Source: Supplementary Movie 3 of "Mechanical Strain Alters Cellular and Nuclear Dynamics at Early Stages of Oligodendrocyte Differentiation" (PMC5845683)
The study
The authors culture oligodendrocyte progenitor cells (OPCs) from neonatal rat cortex on fibronectin-coated silicone (PDMS) plates, switch them to differentiation medium, and compare cells with and without a constant 10% tensile strain over the first 48 h, measuring nuclear dynamics, cell migration and the cytoskeleton.

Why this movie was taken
To show how the position of the nucleus is tracked in single cells. Top panel: unstrained OPC ("No Strain"); bottom panel: OPC under 10% strain; both about 1 h after induction. Gray is bright field, green is the nucleus (histone H2B-GFP), and the red line is the trajectory of the nucleus centroid; the track is already drawn in the first frame. 40X objective, one frame every 30 s, printed clock 0.0 to 29.5 min. Scale bars 10 µm in each panel; the bottom panel is shown at higher magnification, so on-screen distances cannot be compared directly.

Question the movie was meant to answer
How does the nucleus of each cell move over half an hour, without and with strain?

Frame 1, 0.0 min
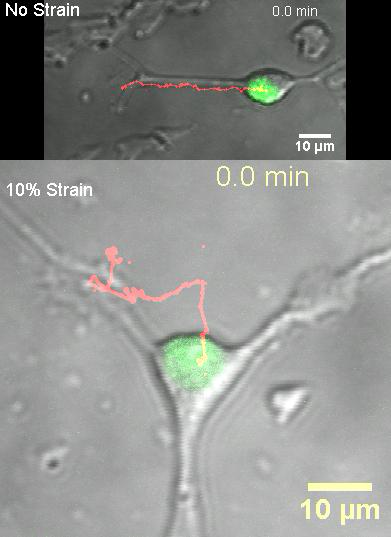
Each panel follows one oligodendrocyte progenitor, a migratory glial cell that explores its surroundings with thin processes and later matures to myelinate axons. Its processes hold the fibronectin substrate, probably through integrins. In migrating neural cells generally, microtubule motors and actomyosin move the nucleus, which is coupled to the cytoskeleton through LINC complexes in its envelope. Substrate tension can reach the nucleus by the same adhesions and linkages, so the experiment asks whether sustained stretch changes how the nucleus travels.

About an hour after induction, both cells still have the simple shape of progenitors. The unstrained cell is bipolar, its H2B-GFP-labelled chromatin filling a nucleus roughly 10 µm long in a compact soma, with one long straight process and a shorter one opposite. The strained cell has three thick processes meeting at a triangular soma, and its nucleus, also about 10 µm across, sits against the concave edge between two of them. This difference in polarity need not come from strain, since each condition is one cell.

Nothing has moved yet, but each nucleus sits at one end of its pre-drawn track, presumably the start. The unstrained path runs about 45 µm, nearly straight alongside the long process; the strained path turns sharply and crosses substrate the soma does not yet occupy, so the cell body would probably have to move too.

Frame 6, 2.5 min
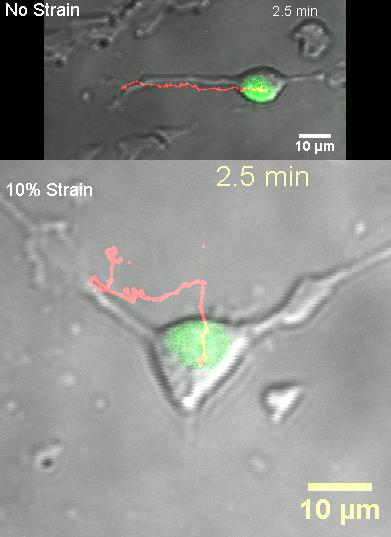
The strained cell gives up one of its three anchors. The process opposite the nucleus lets go at its tip by about 1.5 min, then shortens faster and faster. By 2.5 min at least 20 µm of it has been drawn in, leaving a blunt point on the soma with a faint wisp behind. This probably reflects adhesion release followed by actomyosin contraction and elastic recoil.

The nucleus barely shifts until the last 30 s, then moves about 2.5 µm away from the collapsing process and looks slightly flattened against the concave edge, where small ruffles appear. That order suggests that losing the rear anchor upsets the force balance on the nucleus, through rear contraction, pull from the remaining processes, or both.

The unstrained nucleus holds still until 1.5 min, then advances about 1.5 µm toward the long process, and the soma moves with it while the trailing process stays attached and lengthens. Both nuclei therefore start from rest, but only the strained one follows a visible loss of an anchor.

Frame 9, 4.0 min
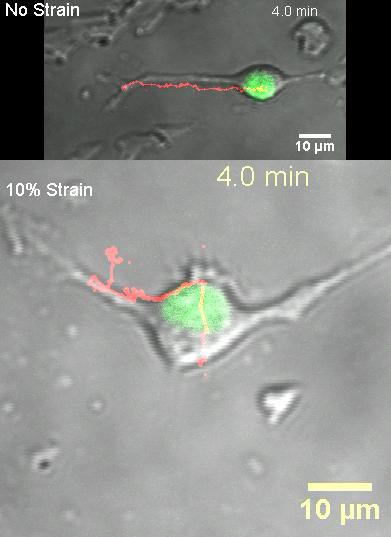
The strained cell now moves its soma and nucleus together into the space between its two remaining processes. Fine, finger-like ruffles grow along the concave edge from 3.0 min, before the main jump. The nucleus creeps about 2 µm by 3.5 min, then advances nearly 4 µm in the last 30 s, while the rear point follows and blunts and the edge ahead bulges around the nucleus. Protrusion before rear advance argues against simple passive recoil. Actin assembly probably makes room in front, while rear actomyosin contraction and tension in the two anchored processes could supply the drive; these frames cannot separate them. The nucleus stays oval, so the step moves it without lasting deformation.

The unstrained cell has paused: its nucleus shifts by about 1 µm or less with no net progress and looks a little rounder, while both processes stay attached. A polarized shape therefore does not guarantee continuous advance.

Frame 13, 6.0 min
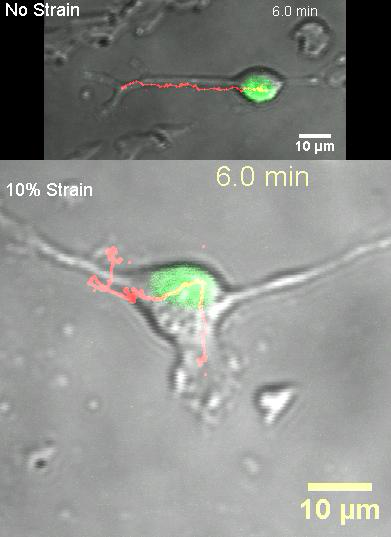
The strained cell switches its protrusive activity from the concave edge to its old rear. The ruffles fan out around the nucleus at 4.5 min, then fade into a smooth edge by 5.5 min. The nucleus moves forward about 4 µm by 5.0 min, stalls, then turns toward one of the two remaining processes, covering about 1.5 µm in the last 30 s. Only after the stall does a broad, ruffling protrusion burst from the rounded rear, reaching about 10 µm by 6.0 min. Retraction therefore did not commit that side to being the rear; actin assembly has probably restarted there.

The nucleus does not follow this new protrusion. It lies flattened against the smooth edge while the opposite process straightens and thins, suggesting that local adhesions release and tension in the two processes constrains it.

The unstrained nucleus makes almost no net progress, yet its leading end keeps exploring: a second, fainter arm now diverges clearly from the first, so the long process ends in a fork. Leading-end growth is thus uncoupled from nuclear advance during this pause. The trailing process thins and becomes patchy near the soma, perhaps an early sign of rear release.

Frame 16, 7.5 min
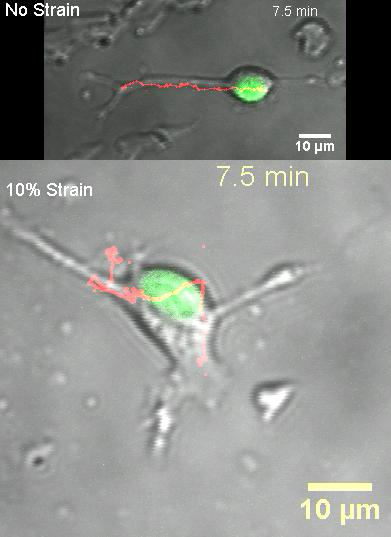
The strained cell loses a second anchor. Its process on the far side of the nucleus from the chosen path, which had straightened and thinned, carries a swelling near its visible end by 7.0 min. In the next 30 s that swelling snaps about 15 µm toward the soma, leaving a faint trailing thread. This probably reflects adhesion failure under tension, then elastic recoil and contraction.

The nucleus was already creeping about 0.5 µm per frame toward the surviving process, so the detachment did not start the movement. As the anchor fails, the nucleus speeds up and tilts, and the nearby corner of the soma sags. That supports the idea that process tension was constraining it. The new protrusion narrows into a bright finger about 5 µm farther out, yet still does not draw the nucleus after it.

The unstrained cell ends its pause: nucleus and soma travel together about 2.5 µm toward the long process, mostly in the first minute. The trailing process thins to a thread without visibly detaching, so its hold on the soma is probably weakening.

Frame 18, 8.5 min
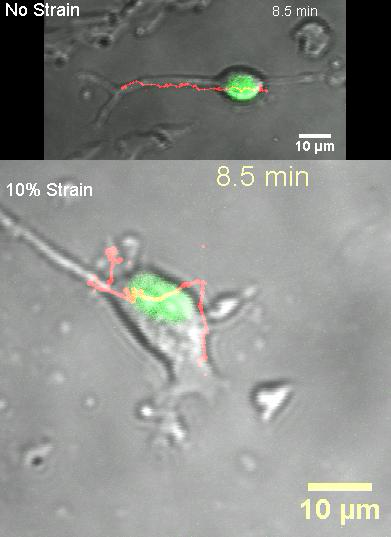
The strained cell reels in its failed anchor and is pulled into a nearly bipolar shape. The process swelling moves another 6 µm or so toward the soma, then about 5 µm, and ends beside the cell body. Slowing after the initial 15 µm snap fits elastic recoil giving way to slower contraction or drag.

The nucleus advances about 1.5 µm toward the surviving process in the first 30 s, then nearly stalls. This burst just after detachment supports release of a restraint, but the brief response suggests that the nucleus soon meets a new force balance. The old-rear finger collapses into bright, rounded ruffles, probably because it failed to form stable adhesions. Meanwhile loop-like ruffles enlarge beside the surviving process, just ahead of the nucleus, so actin-driven exploration is now active at both ends.

The unstrained nucleus and soma travel about 2.5 µm together toward the long process at an even pace. The threadlike trailing process remains attached, so complete rear release is not required for this advance.

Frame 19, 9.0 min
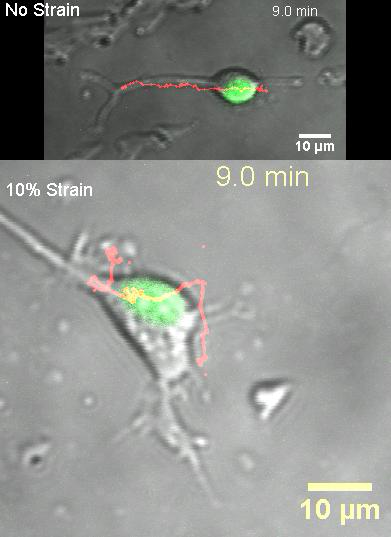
The unstrained cell now lets go at the rear. Its trailing process, stretched to a thread, pulls away from its distal contact and shortens by roughly 7 µm, leaving a blunter, thicker end, as expected when an adhesion fails and tension relaxes. Nucleus and soma move only about 1-1.5 µm toward the long process, close to their recent pace, so release brings no immediate jump.

The strained cell rebuilds its old rear instead. The rounded ruffles give way to a slender, branched process whose tip reaches about 10 µm farther, while its broad base narrows into a neck. This is fast for actin assembly alone, so folded membrane may also be unfurling. The earlier collapse was therefore temporary, not a lasting failure. The recoiled swelling flattens into fine wisps, perhaps by merging with the soma or spreading again, and a thin spike projects beside the surviving process. The nucleus shifts about 1.5 µm toward that process, again away from the strongest protrusion.

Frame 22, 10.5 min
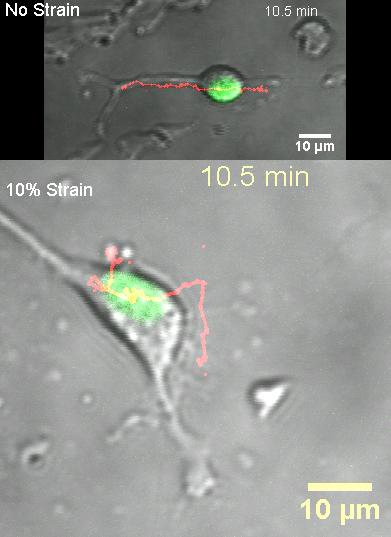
The strained cell settles into a two-ended shape, withdrawing its side structures while keeping the processes at opposite ends. The wisps left by the recoiled swelling fade and the soma edge rounds off, so they are not re-establishing an anchor. The spike beside the surviving process also disappears. The rebuilt old-rear process gains little length, but its broad, ruffled part shifts about 5 µm outward along the thin tip in the last 30 s and compacts into a club. Cytoplasm and membrane are probably filling an existing extension, with its base thinning to a smooth shaft.

The nucleus again goes the other way, about 3 µm in small steps into the widening base of the surviving process. Its movement is therefore more closely aligned with that anchor than with the most active protrusion.

The unstrained nucleus and soma advance 4-5 µm toward the fixed fork of the long process, speeding up slightly. The freed trailing process follows and shortens by about 3 µm, consistent with reduced rear drag rather than a recoil-driven jump.

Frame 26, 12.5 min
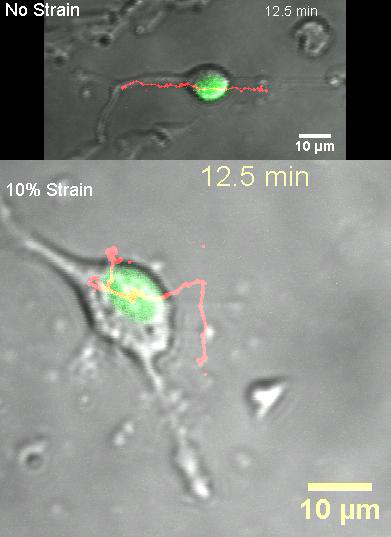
The strained cell slackens and rounds up, and its nucleus stalls. The soma's straight edge away from the nucleus bows outward from 12.0 min. The surviving process bends and thins farther out, and the rebuilt process becomes thin and beaded beside the soma. Together these suggest falling tension along the cell axis, through weakening adhesions, cortical contraction, or both, although some of the beading could be defocus. The rebuilt process's club compacts into a bright knob at 12.0 min, then elongates, with its tip holding its ground. Its side branch breaks into faint pieces, while a small ruffle appears below the bowed edge at 12.5 min.

The nucleus fluctuates by less than about 1 µm and tilts slightly, so its advance toward the surviving process has stopped even though that process is still connected.

The unstrained nucleus and soma move about 4 µm together toward the stationary fork, fastest in the first 30 s. The released trailing process fades to faint threads, probably being drawn in or left behind.

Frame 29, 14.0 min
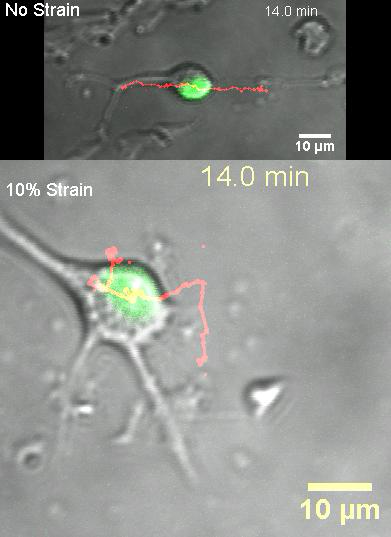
The strained cell regains a third process and draws its outline taut again, yet its nucleus stays put. The small ruffle below the soma's bowed edge becomes a forked, fingered outgrowth about 10 µm long by 13.0 min, then lengthens to 15-20 µm and thins. The rebuilt process changes too: its distal club breaks up into bright mid-shaft folds and side branches, then the shaft becomes straight and smooth, probably as membrane and cytoplasm redistribute along it. The surviving process also straightens, and the soma edge turns concave between the processes. Tension has probably recovered, so the slackening was brief.

The nucleus shifts by less than about 1 µm and keeps nearly the same shape. New protrusion again fails to draw it along, perhaps because processes on several sides now balance their pulls, or because nuclear motors are not engaged.

The unstrained nucleus and soma travel 5-6 µm together toward the fork, mostly before 13.5 min, then slow. With one dominant leading process, movement remains directed.

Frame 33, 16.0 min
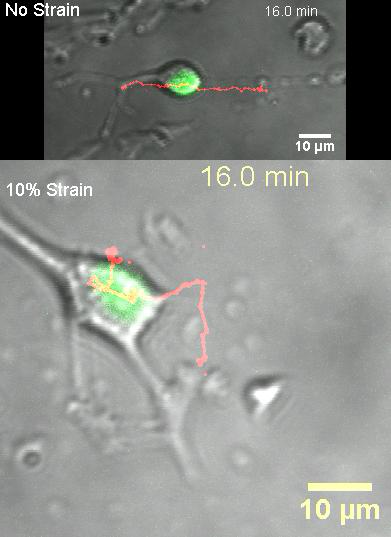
The strained cell remodels its processes while tightening its soma, and its nucleus moves again. The new third process gives up its long tip: by 14.5 min ruffles and branches fill its distal end, and by 16.0 min only a thin shaft about 13 µm long remains distinct, its base shifted toward the surviving process. Its ruffled end now sends faint strands sideways to the shaft of the rebuilt process, so the two appear to meet far from the soma. The rebuilt process broadens 10-15 µm from the soma into a Y-shaped, sheet-like branch, so actin-driven exploration now occurs along its shaft.

The nucleus drifts slightly toward the two rear processes and lengthens a little, as opposing pulls might produce, then moves about 2 µm toward the surviving process in the last 30 s. The soma's rounded flank flattens into angular edges in that same interval, consistent with renewed contraction or tension, though the order is unresolved.

The unstrained nucleus and soma cover about 3.5 µm toward the fork, mainly from 14.5 to 15.5 min. Their directed advance also comes in bursts.

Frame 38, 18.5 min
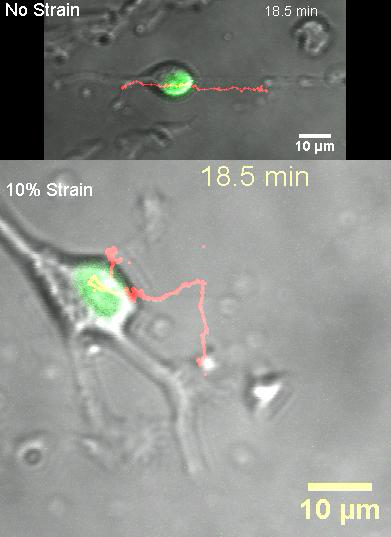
The strained cell's nucleus and soma jump together toward the surviving process after a hold at the opposite end fails. By 16.5 min a side branch of the rebuilt process reaches a bright particle; the link thins, then breaks up by 17.5 min, leaving a bright bead by 18.5 min. The nucleus slips about 2 µm backward by 17.5 min, then advances roughly 2 and 2.5 µm in the last two intervals as the soma's rear edge follows. The delay argues against immediate recoil; losing that contact may have let contraction and pull from the surviving anchor win. The rebuilt process stays attached, with a longer base and sharper elbow.

The unstrained cell prunes its fork: one branch retracts about 10 µm, mostly after 16.5 min, while the other persists, probably settling the direction. Its nucleus advances only about 2 µm, while granular cytoplasm expands ahead of it. Soma and nucleus are therefore less tightly coupled than earlier steps suggested, resembling the swelling that extends into the leading process before nuclear movement in cortical interneurons [PMC7642122].

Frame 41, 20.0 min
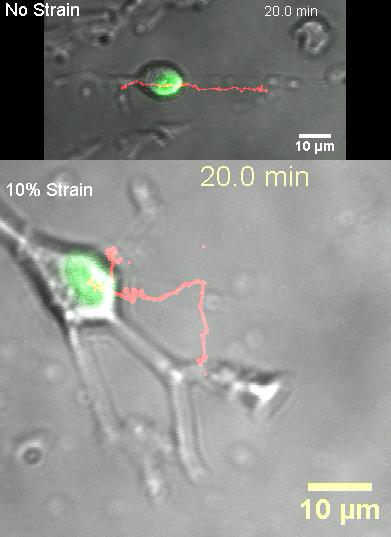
The strained cell's nucleus makes one more step toward the surviving process, then stops as the cell restores holds at its opposite end. It advances about 2 µm by 19.5 min, with the soma's rear flank steepening behind it, and barely moves in the next 30 s. The rebuilt process's side branch starts reaching out again by 19.0 min and by 19.5 min rejoins the bright particle, turning its elbow into a sharp Y. Since the nucleus advances while this link re-forms, losing that contact was probably not the sole trigger for the earlier jump. A branch near the base of the third process appears and vanishes within a minute, while the process itself widens and tightens. Tension from these holds may now oppose further advance.

The unstrained nucleus pauses until 19.0 min, then travels about 3 µm toward the fork. It follows the granular cytoplasm that expanded earlier, as in two-step neuronal migration, but the soma's rear moves with it and the cell rounds, so actomyosin contraction probably contributes.

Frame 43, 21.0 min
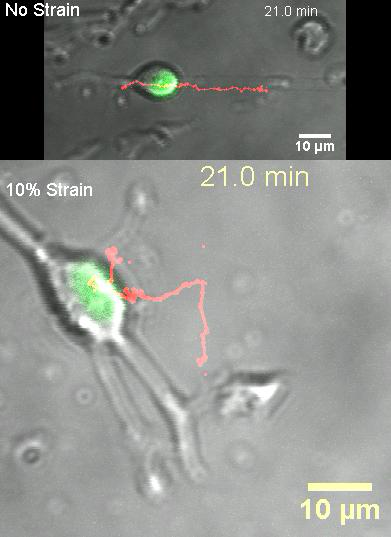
The strained cell reverses: its nucleus and soma are drawn back from the surviving process toward the two processes at the opposite end. The nucleus barely shifts until 20.5 min, then retreats about 2-2.5 µm and stretches along the cell axis. The soma's flat edge between those two processes first arches, then narrows as their bases converge to nearly half their spacing, making the cell spindle-shaped. The surviving process stays straight, so a stronger opposing pull fits better than slack at that anchor; contraction of the soma cortex probably helps.

The rebuilt process's link to the bright particle thins to a wisp and its elbow opens as the nucleus backs away. The nucleus also slipped backward when this link broke earlier, so its loss does not favor forward movement by itself, and the remaining holds probably supply the pull.

The unstrained nucleus advances about 1.5 µm toward the fork while the soma tapers into the leading process and a small side branch shortens, keeping its course.

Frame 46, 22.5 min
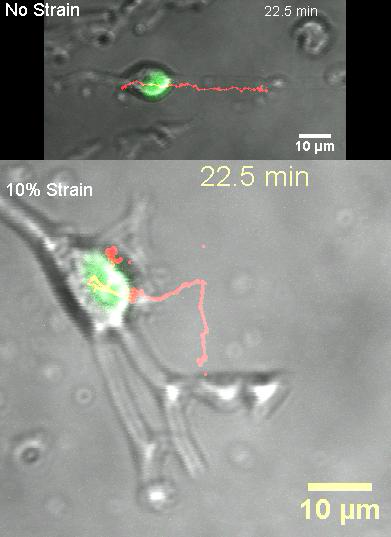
The strained cell rebuilds its rear holds, but its reversal turns into a sideways move. By 21.5 min the wisp to the bright particle is a continuous link again; it then thickens into bright folds, probably as membrane and cytoplasm flow in, and the elbow is drawn about 3 µm toward the soma while the process tip stays in place. The third process lengthens by about 2 µm, and a cross-strand joins it to the rebuilt process by 21.5-22.0 min, tying the two holds together.

The nucleus shifts about 1 µm toward its free flank by 22.0 min, then a little over 1 µm farther that way in the last 30 s as the soma's rear point follows. It makes no clear progress toward either end of the cell. Renewed attachment therefore does not by itself pull the nucleus backward, so net contraction and tension probably matter more.

In that last 30 s, a thin side process on the nucleus's flank broadens into a ruffling sheet. The nucleus had already begun shifting toward that side, so this sheet cannot have started the movement.

The unstrained nucleus and soma move another 2-3 µm together toward the fork, with granular cytoplasm still leading.

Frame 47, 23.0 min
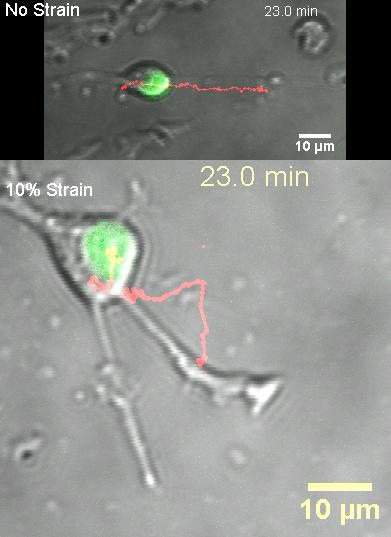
The strained cell throws its nucleus about 5 µm in 30 s, its fastest step so far. The nucleus heads into the flank where the sheet had just spread, rather than straight along the surviving process. The soma's opposite end follows by a similar distance, and the sheet gives way to a smooth, rounded edge with only a thin side process beyond. For once, the nucleus moves toward a fresh protrusion, which may have made room or gripped briefly.

Release behind it is probably the better explanation. In the same interval the rebuilt process loses its distal end beyond the elbow, so its link to the bright particle becomes its only visible ending and the sharp elbow opens into a smooth, nearly straight shaft. The cross-strand to the third process is gone too, and the third process thins and kinks where that strand had joined it. Failure of these holds would suddenly unbalance the soma, although one frame cannot order the events. The nucleus changes from an oval to a teardrop tapered toward those two processes, suggesting that it is squeezed from behind or still held there, although a focus shift may exaggerate this.

The unstrained nucleus pauses, moving less than about 1 µm.

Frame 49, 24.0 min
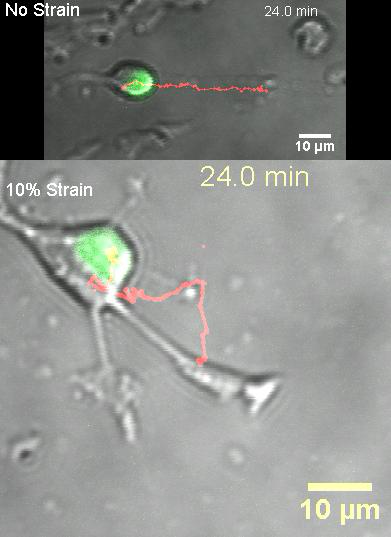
The strained cell starts to withdraw its third process, but this brings no new nuclear jump. The tip lets go and draws back about 3 µm by 23.5 min, then nearly 5 µm more, while the distal shaft turns beaded and the mid-shaft kink spreads into ruffled branches. That acceleration resembles the first retraction, and the branches probably gather surplus membrane and renewed actin growth. The process kinked during the preceding 5 µm jump, so its hold was probably already weakening then, although visible tip retraction comes only afterward.

The nucleus shifts only about 1 µm, toward the surviving process, and tilts, while the soma's flank sinks back from the thin side process. The rebuilt process, now ending on the bright particle, keeps that attachment and a taut shaft, probably still restraining the soma.

The unstrained nucleus ends its pause and travels about 5 µm toward the fork, faster in the second 30 s. The soma's rear keeps pace, and the nucleus takes over space held by granular cytoplasm, again fitting cytoplasm-first advance with rear contraction.

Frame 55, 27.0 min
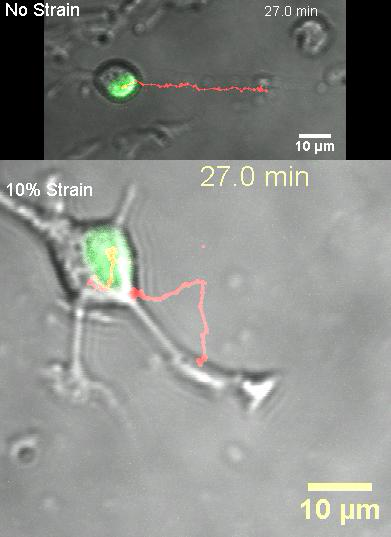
The strained cell stops withdrawing its third process and braces its soma against it again, and its nucleus settles back slightly instead of advancing. The ruffled branches consolidate into a spread end, while the shaft straightens and swings toward the surviving process by 25.5 min. It stays straight as the distal branch thins, so that end has probably regained grip and the retraction was only partial. The soma edge between the third and rebuilt processes is pulled open from 26.5 min, their bases parting from about 3 to 8 µm, reversing the earlier narrowing. Fine wisps appear below this edge, perhaps membrane ruffles or retraction fibers. Relative to the substrate, the nucleus drifts about 1.5 µm back toward these two processes and narrows in the last 30 s, as opposing tension or cortical squeezing could produce.

The unstrained nucleus and soma advance about 5-6 µm toward the fork in small bursts. The soma rounds up and its leading process becomes faint, suggesting contraction with weaker adhesion. Granular cytoplasm again fills the front, leaving the nucleus toward the rear.

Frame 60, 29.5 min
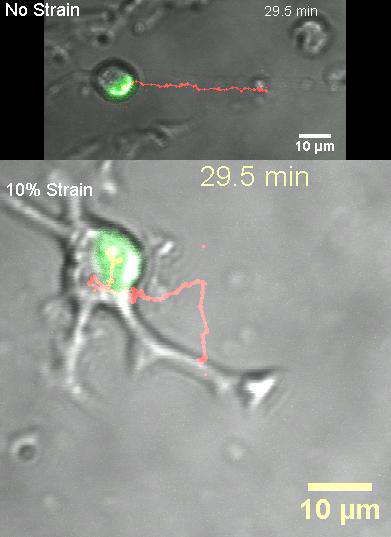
The strained cell ends the movie still redistributing its holds, without committing to a direction. The thin side process on the nucleus's flank fades by 28.0 min and is gone by 28.5 min, when that angular flank springs into a smooth dome. The nucleus shifts only about 1.5 µm, into the domed side and away from the surviving process, suggesting that local tension was released. Small ruffles appear beyond the dome afterward, and the branch beside the surviving process becomes a straight process.

The rebuilt process grows a knob at 27.5 min that spreads into a triangular web by 29.0 min, while the shaft bends toward it, as if it had gripped and pulled. The third process's distal branch shrinks and the two bases converge again.

The unstrained cell stays rounded and nearly stalls, its nucleus at the rear advancing about 1 µm. Net nuclear travel is about 44 µm, nearly straight, versus only about 16 µm under strain once the slow shift of the whole strained field is subtracted (about 20 µm on screen). Both nuclei covered comparable path lengths, so they differ mainly in persistence; one cell each cannot establish that strain is the cause.

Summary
Each oligodendrocyte progenitor moves its nucleus mainly by carrying the whole soma, with adhesive processes as anchors and, probably, actomyosin and microtubule motors supplying force. The unstrained cell is bipolar and keeps one dominant leading process, whose end opens into a clear fork by about 4-6 min while the nucleus pauses. The nucleus then advances in bursts toward that fork. The trailing process lets go by 9.0 min without a jump, one fork branch retracts by 18.5 min, and the cell ends rounded with cytoplasm ahead of the nucleus.

The strained cell starts with three anchors. One retracts by 2.5 min, and the soma and nucleus move into the space between the others. A second fails by 7.5 min, and the nucleus shifts toward the survivor. The old rear rebuilds a process and a third process grows by 14.0 min, after which the nucleus stalls, creeps, steps forward, and briefly reverses (20.5-21.0 min). At 23.0 min it jumps about 5 µm into a flank, as the rebuilt process loses its distal end and its cross-strand to the third process; then it settles back slightly.

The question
The unstrained nucleus travels nearly straight, about 44 µm net (about 1.5 µm/min), in bursts separated by pauses; 0.0, 14.0 and 29.5 min show this. The strained nucleus ends only about 16 µm from its start relative to the substrate. The drawn track overstates this, because the whole strained field shifts about 5 µm. Sampled every 2 min, its path is about 40 µm, not much shorter than the unstrained 47 µm, so the clearest difference is persistence rather than total motion. It turns sharply near 5-6 min, reverses near 21 min and turns again by 23.0 min.

The movie clearly answers how these two nuclei moved, but only partly addresses strain. There is one cell per condition and neither was seen before stretching. Starting polarity also differs, and the study's lower-magnification movie shows both spindle-shaped and multi-process cells in each condition. In cultured Schwann cells, another glial type, multipolar cells mostly move their process tips while the soma moves slowly, even without strain [PMC3522601]. Soma travel also contributes to both tracks.

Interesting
First, strained nuclear steps often accompany process loss or tightening, and new protrusions usually fail to attract the nucleus. Anchor tension may steer it. I am moderately confident: the 5 µm jump coincides with loss of rear holds, but a sheet had also just spread on that flank. In Schwann cells, inhibiting myosin II at the rear collapses the trailing process and speeds the soma [PMC3522601]. Laser-cutting single processes, with traction-force imaging and myosin or LINC disruption, would test this.

Second, the strained cell's retracted rear becomes protrusive again at about 5.5-6 min, collapses, then rebuilds a lasting process. The reversal is clear; its cause is not. Polarity may be set by local adhesion rather than retraction history. Imaging F-actin, paxillin and Rac activity in many strained and unstrained cells would test whether strain promotes it.

Third, granular cytoplasm expands ahead of the unstrained nucleus at 16-18.5 min, before nuclear advance, and lies ahead again at the end. In cortical interneurons each nuclear step begins with a swelling extending into the leading process [PMC7642122], but I have low to moderate confidence in the parallel because the soma's rear usually moves too. Labelling centrosome, microtubules and myosin II, then inhibiting dynein or myosin, would separate pulling from pushing.

